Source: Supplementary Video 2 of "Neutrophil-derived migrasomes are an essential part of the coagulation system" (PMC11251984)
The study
The authors study migrasomes, which are vesicular structures that can grow on retraction fibres, the long membrane tethers left behind the trailing edge of migrating cells. They work with mouse and human neutrophils and blood.

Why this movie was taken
Mouse neutrophils were labelled with Ly6G, which has no human homologue, so antibodies against human neutrophil surface markers were screened. Here neutrophils isolated from human peripheral blood were seeded in a dish coated with fibronectin (10 µg/ml) and imaged live in three dimensions on a Dragonfly spinning disk confocal microscope. No drug treatment is mentioned. Magenta is PE-anti-CD66b and green is APC-anti-CD16, both antibodies against neutrophil surface markers. Left panel: CD66b alone. Right panel: the same field with CD66b and CD16 merged. The clock (h:min:s) runs from 0:00:00 to 1:07:59. The frame interval is not stated in the caption. Scale bar 7 µm.

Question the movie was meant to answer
How do human neutrophils behave on this surface, what, if anything, do they leave behind, and how does each marker label the cells and any such material over time?

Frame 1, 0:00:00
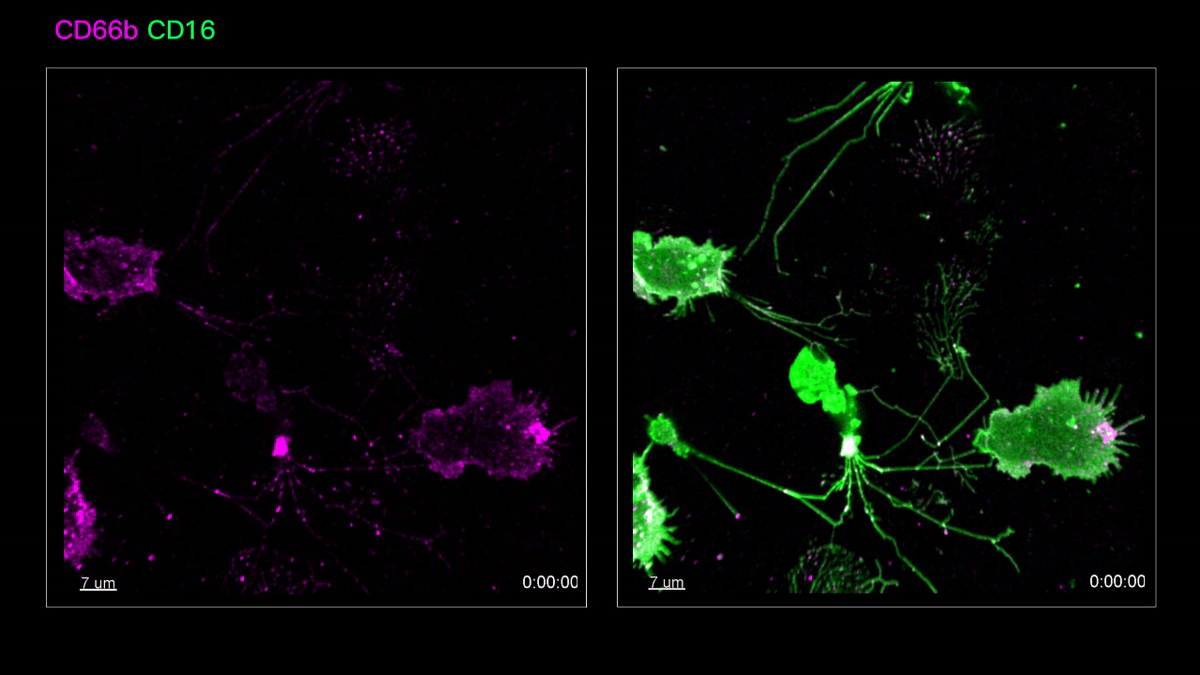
Human neutrophils crawl on fibronectin by gripping it through integrins, pushing out an actin-rich front and pulling in the rear. Where the rear stays stuck, the membrane is drawn into retraction fibres, on which migrasomes can swell. CD66b (CEACAM8) and CD16 (on neutrophils mainly FcγRIIIb) are both GPI-anchored in the outer leaflet, so their antibodies should follow plasma membrane off the cell. The movie tests whether they do, and whether they label it equally.

The cells have clearly adhered and moved before the clock starts. Three spread cells bear spiky edges, and long, branched, kinked fibres run between or behind cells. CD16 traces these fibres almost continuously, whereas CD66b is fainter and more punctate, and concentrates in a cap at one edge of the right-hand cell, possibly its uropod. Lacy patches with no cell body over them are probably membrane footprints of cells that have left. Some fibre-associated dots could be migrasomes, but one frame cannot show them growing.

The central lobed body is rich in CD16 and poor in CD66b, yet joins a compact knot bright for both, from which fibres radiate. It may be a rounded cell tethered by its rear, or a damaged cell or large fragment; its later movement should help decide.

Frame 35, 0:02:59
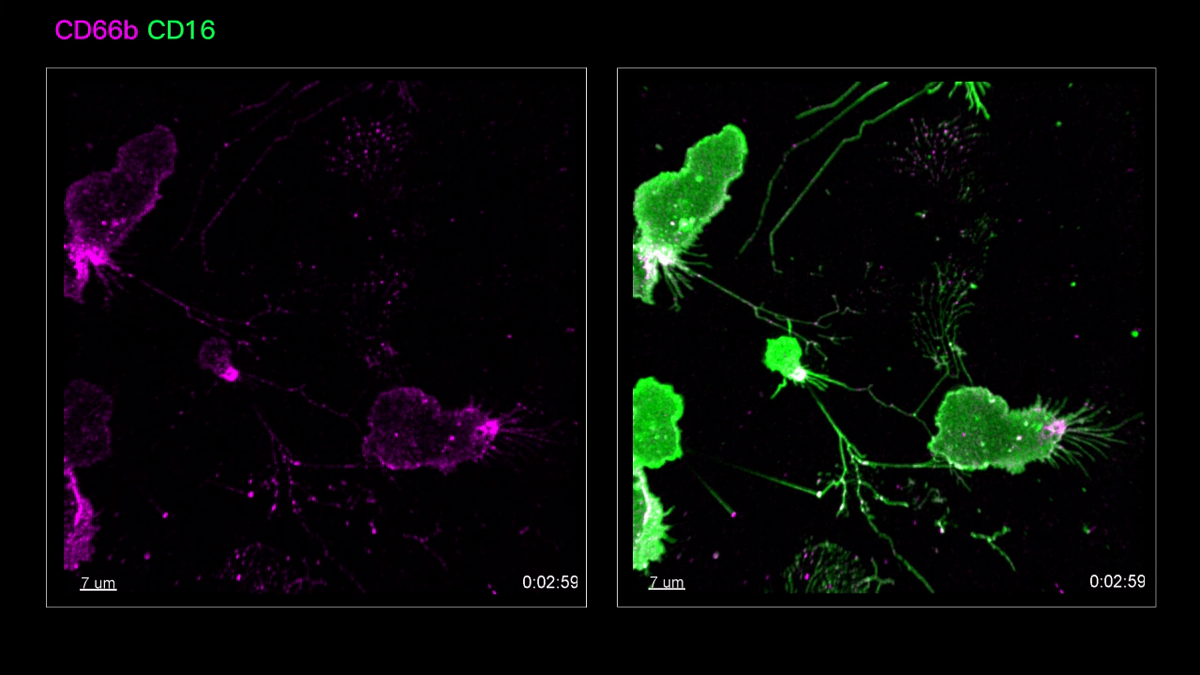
The neutrophils are polarising and crawling, and each rear collects CD66b and pays out fibres. The right-hand cell throws its front out about 8 µm in the first 46 s; its CD66b cap then follows steadily, moving about 10 µm by 0:02:59 and trailing lengthening fibres, so the cap is a uropod. The upper-left cell makes this polarity afresh: a smooth lobe pushes out over about two minutes while CD66b gathers at the opposite, fibre-bearing end. Rearward cortical flow probably sweeps CD66b there; membrane folding, or another cell pressed against that end, could add to the brightness.

The central body now looks like a motile cell rather than debris. Its bright knot leaves the fibre hub within 46 s, the body spreads, then contracts, and a CD66b-rich pole re-forms facing the fibres, which remain anchored. Its smaller outline probably means partial detachment.

A cell at the upper edge enters and withdraws, leaving a fresh tuft of CD16-rich fibres. Footprints and most older fibres barely move, as expected of membrane stuck to fibronectin, but one hub branch loses its middle by 0:01:29 while its tip stays put, so it probably broke. No dot clearly swells into a migrasome yet.

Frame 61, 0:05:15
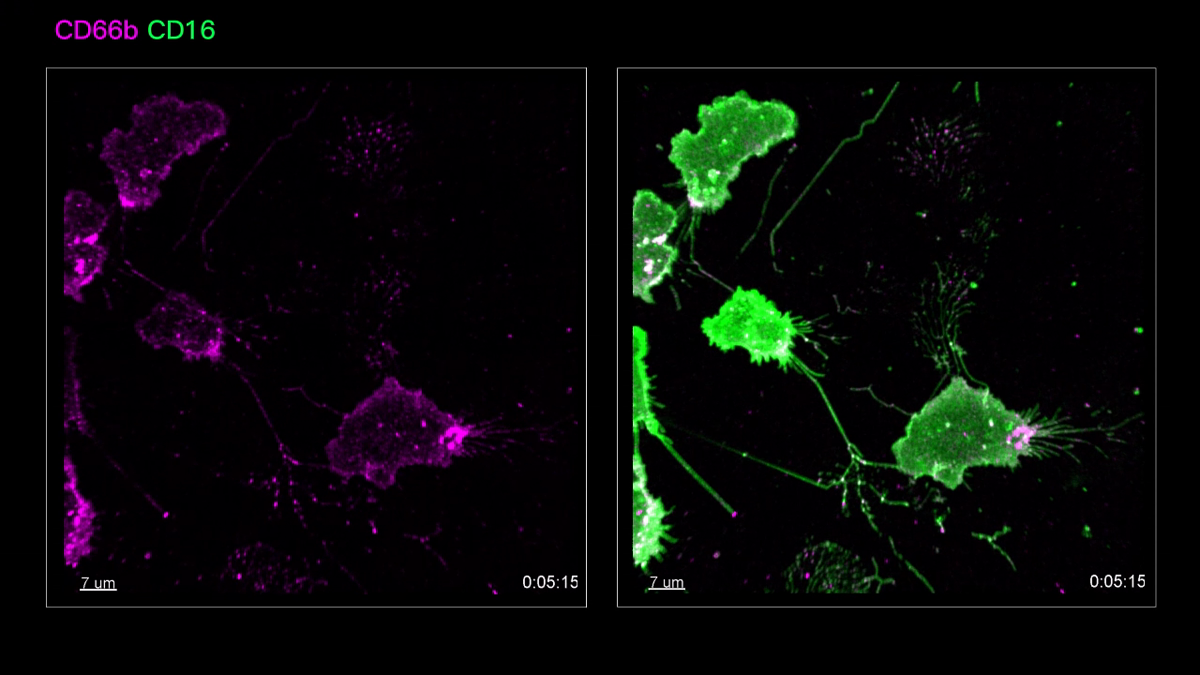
The neutrophils keep migrating by advancing a broad front and releasing the rear, and some tethers now fail. The central body is clearly a motile cell: it respreads within 45 s, pushes a lobe away from the fibre hub, then contracts, leaving short new fibres at its spiny rear, where CD66b gathers. Its CD16 stays brightest in the field, suggesting cell-to-cell differences in surface receptor.

The right-hand cell moves about 7 µm, its fibres staying fixed behind its CD66b-rich uropod. The upper-left cell draws its rear into a narrow, fibre-bearing point. A separate neighbour emerges beside it, carrying CD66b patches of its own.

The central cell's kinked side fibre loses its near segment, and one upper fibre loses its far part; the remaining pieces stay put, suggesting breakage and recoil of taut membrane. The tuft at the upper edge largely disappears too, perhaps reclaimed or detached. Footprints persist, and no dot convincingly swells into a migrasome.

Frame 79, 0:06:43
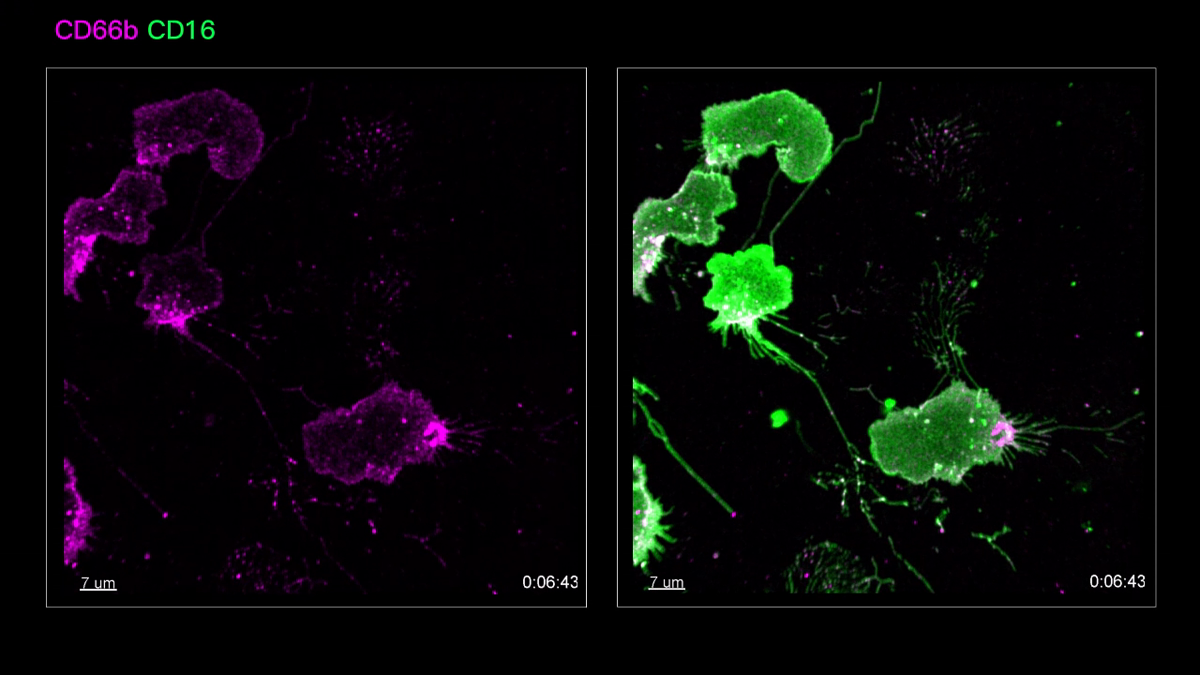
The neutrophils are steering as well as crawling, and each turn moves both poles. The central cell swings its front round to the upper side, and CD66b re-gathers at the base within about 90 s, where the rear draws out as a bundle of CD16-rich fibres still tied to the hub. The upper-left cell extends, then hooks its front back into a crescent within 43 s as it reaches an old fibre. That could be contact guidance, but one encounter cannot show it. Its neighbour crawls further in, keeping CD66b behind.

The right-hand cell's front and uropod both advance about 5 µm, so protrusion and rear release are matched.

The left-edge cell withdraws, leaving a fibre bundle. Its long tether to the hub fades, then vanishes by 0:06:43, probably broken. Two CD16-rich, CD66b-poor bodies, about 2–3 µm across, appear by then. One lies off the tether's path, and neither was seen swelling on a fibre, so drifting fragments or recoiled membrane are as plausible as migrasomes.

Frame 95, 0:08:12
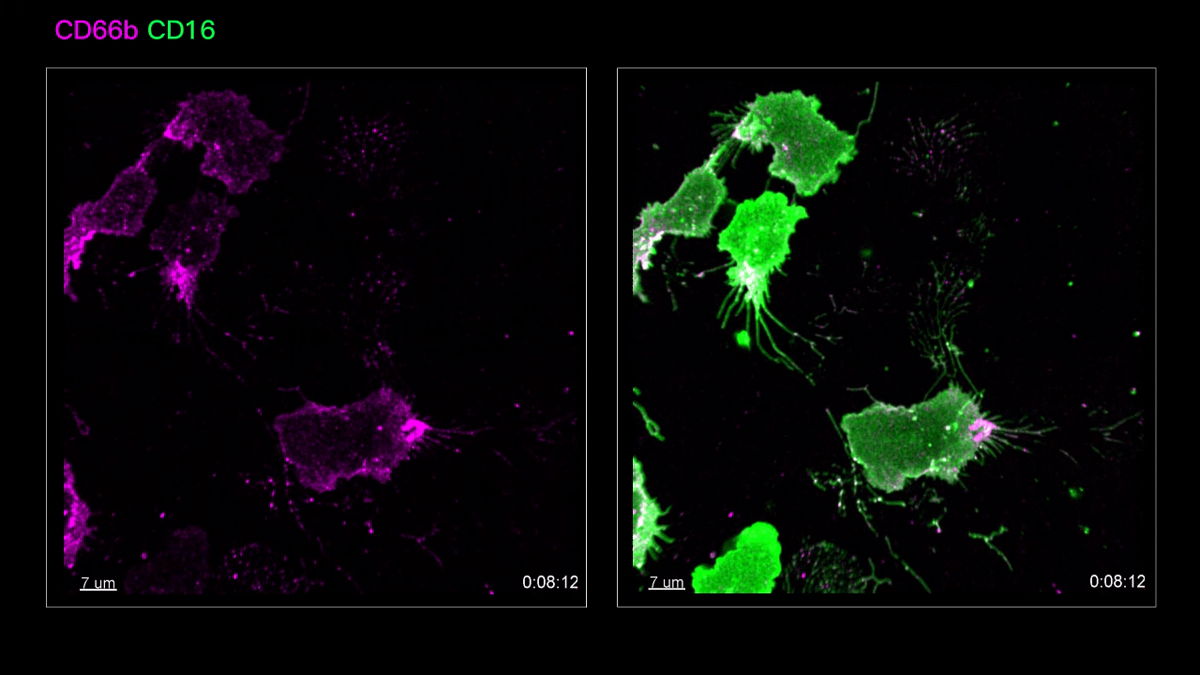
The central neutrophil now crawls decisively away from its fibre hub, and its last long tether fails. Its front advances about 10 µm toward the upper-left cell. It broadens by 0:07:27, then narrows by 0:08:12 into a CD66b-rich uropod, probably through rear actomyosin contraction, with a fan of CD16-rich retraction fibres behind. The hub tether is continuous at 0:07:27 but has a gap at 0:08:12, most likely from breakage under pulling. The left-edge bundle also collapses to a short, slack loop.

The upper-left cell opens its crescent and gathers CD66b into a pointed rear. CD16- and CD66b-positive strands now span to its neighbour, though which cell made them is unclear.

A CD16-bright, CD66b-poor cell crawls in from the lower edge, reinforcing the idea that the marker ratio varies between cells. The right-hand cell keeps advancing at 4–6 µm in all.

The two CD16-rich bodies leave their positions within 44 s, and similar ones appear elsewhere, which favours drifting fragments over anchored migrasomes. Another, blurred at first, sharpens by 0:07:27 on bare fibronectin behind the right-hand cell and is still there at 0:08:12. It has therefore probably settled from above, away from any fibre.

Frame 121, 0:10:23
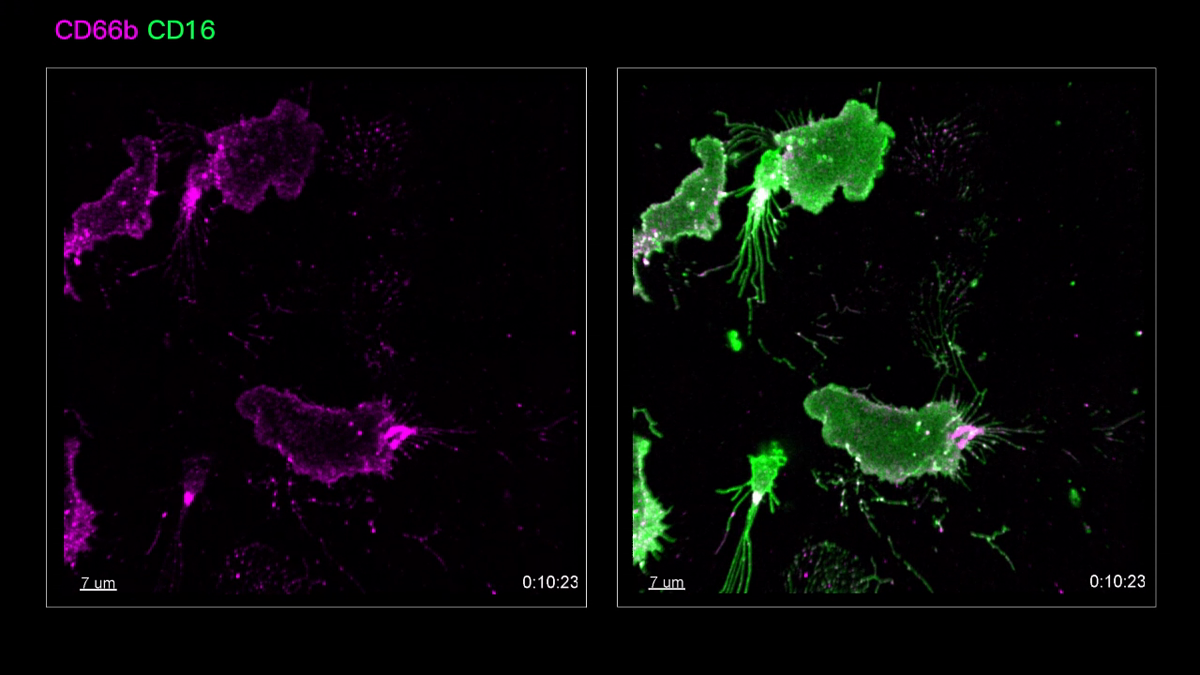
The neutrophils are contracting and releasing their rears, stretching fibres behind them. The lower-edge cell, spread and weakly polarised at 0:08:56, gathers CD66b at its rear by 0:09:39 and by 0:10:23 is a small ruffled body. Its CD66b sits where CD16-rich fibres converge, so this marker ratio and polarity recur in a second cell. The central cell also narrows sharply, squeezing in beside the upper cell as its rear advances about 17 µm. Its fan lengthens, while distal segments separate and stay put. The smaller outlines probably mean partial de-adhesion, with the cell body rounding or lifting.

The right-hand cell elongates: its front gains roughly 8 µm, its uropod only 3–4 µm, so front and rear are no longer matched. The upper cell pulls away from its neighbour, trailing fibres from its own rear; at least those belong to it.

One CD16-rich body stays within about 3 µm and touches a fibre tip at 0:08:56, so it may be loosely attached rather than freely drifting; it does not visibly grow from the fibre.

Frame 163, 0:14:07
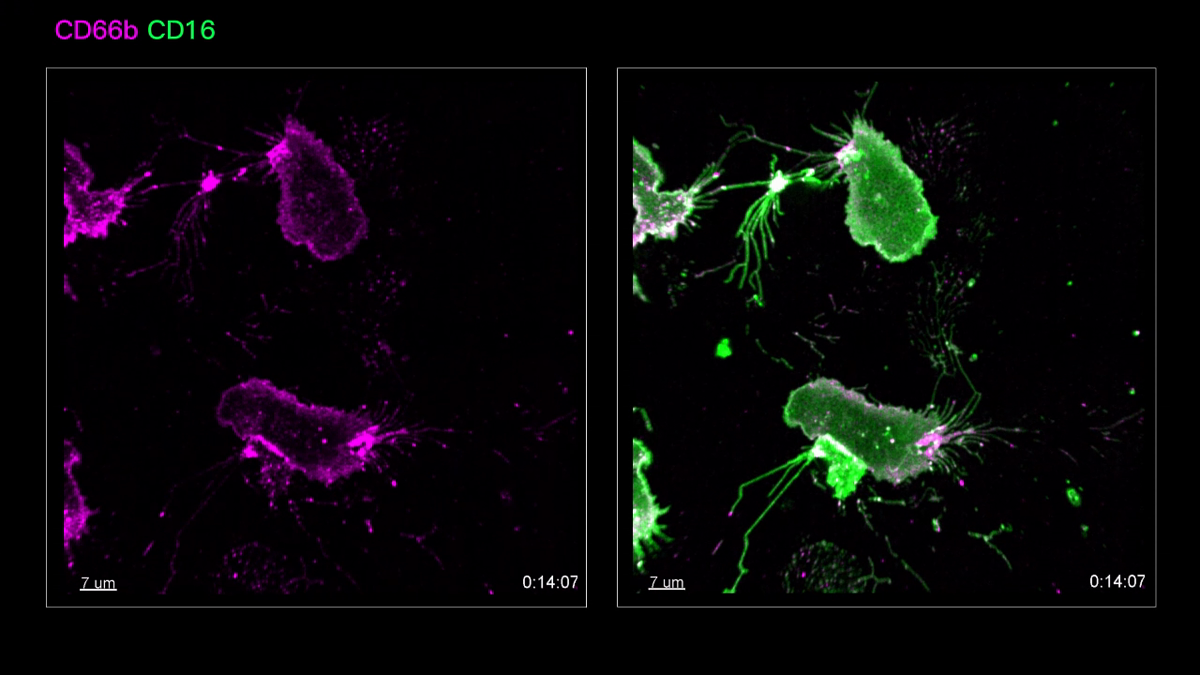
The neutrophils now press against one another, and two of them slim to small, tethered knots at the contacts. The lower-edge cell rounds to about 10 µm by 0:11:07 and meets the right-hand cell. It shrinks to a knot by 0:12:37, then respreads along its neighbour's flank by 0:14:07, still held by a few long CD16-rich fibres. The central cell likewise dwindles to a CD66b- and CD16-bright knot with its fan still attached. The lower cell's recovery argues that shrinkage need not mean loss; lifting or sliding under a neighbour is plausible. CD66b along the lower contact could be rear polarity or overlapping membranes.

The upper cell turns, pushing its front down about 10 µm while CD66b gathers at the opposite pole and fibres stretch from there. The right-hand cell slows sharply: its front gains about 4 µm in nearly four minutes, while its rear catches up and its CD66b cap splays.

The CD16-rich body changes shape but barely moves, consistent with loose attachment.

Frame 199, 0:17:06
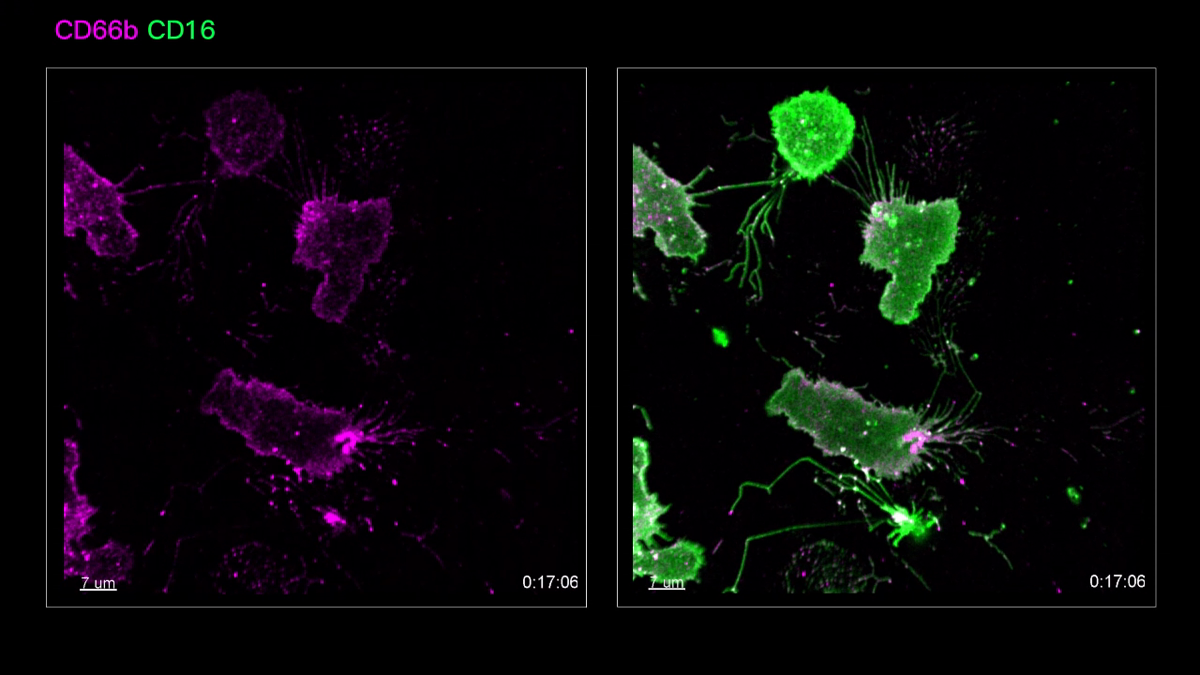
The central neutrophil probably never left: it appears to have lifted off fibronectin while its knot stayed tethered, and now it lands again. At 0:16:23 a CD16-rich patch touches down about 10 µm from the knot as the knot itself puts out a small lobe. By 0:17:06 a CD16-rich, CD66b-poor cell about 16 µm wide sits at the root of the persisting fan. Another cell landing is possible, but this marker ratio fits. The CD66b-bright knot disperses, so concentrated or folded membrane probably explains much of its brightness.

The lower-edge cell shrinks by 0:15:38, respreads clear of its neighbour by 0:16:23, then contracts to a spiky CD66b-centred knot. It stretches beaded CD16-rich fibres behind it; no bead clearly swells.

The upper cell broadens, then extends a narrow lobe as its rear draws out a fibre fan and its CD66b cap loosens into puncta. The upper-left cell repolarises, losing edge-concentrated CD66b as a smooth lobe advances. The right-hand cell creeps only about 3 µm, front and uropod together, and its CD66b cluster keeps its place at the rear.

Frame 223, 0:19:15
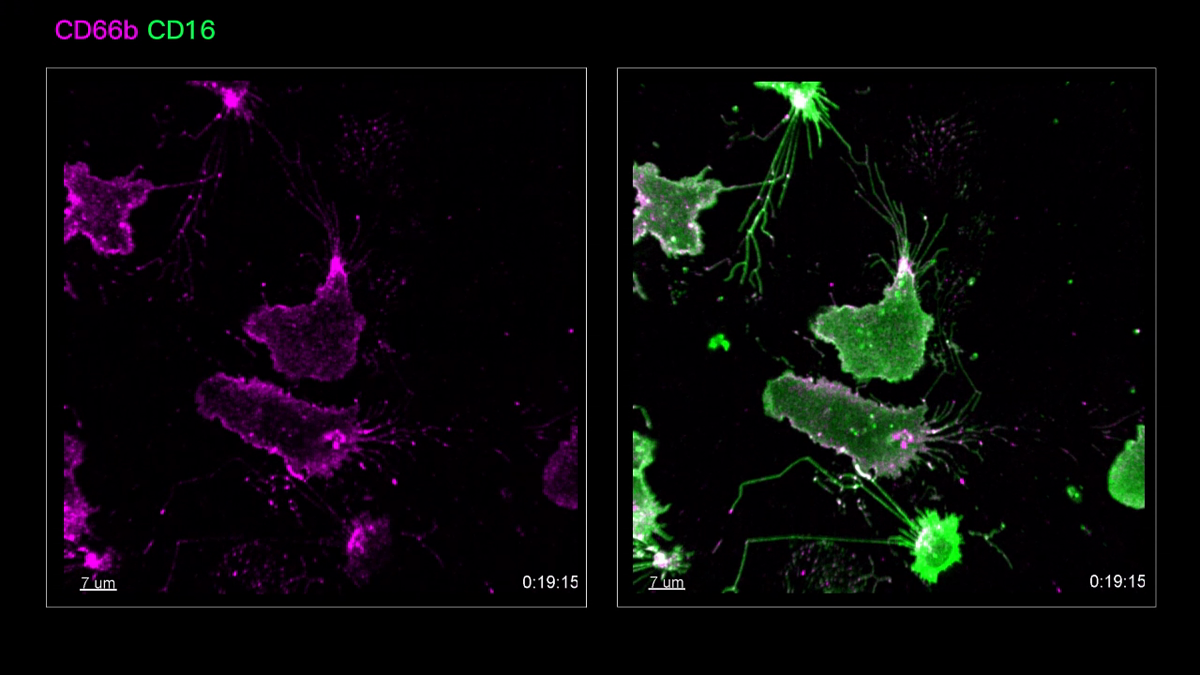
The neutrophils cycle between spreading and rear contraction, and CD66b follows the cycle reversibly. The lower-edge cell opens into a disc about 16 µm wide with dim, even CD66b by 0:18:32, then contracts by 0:19:15, regathering CD66b beside its taut fibres. A cell at the lower left likewise shrinks to a small CD66b-bright knot held by fibres by 0:17:48. The central cell sends a forked front out of view while its rear withdraws about 14 µm to a knot bright for both markers, so membrane folding probably adds to the signal. The right-hand cell's cluster stays CD66b-dominant, suggesting some selective enrichment too.

The upper cell protrudes first, by about 8 µm in 42 s, then broadens as its rear speeds up and narrows into a fibre-bearing uropod. Delayed actomyosin contraction would fit. The central cell's fan straightens near its root while its branched ends stay anchored.

The lower cell's long fibre is hard to trace at 0:18:32 but straight again at 0:19:15, so a fibre can slacken or lift out of view without breaking. No migrasome clearly swells.

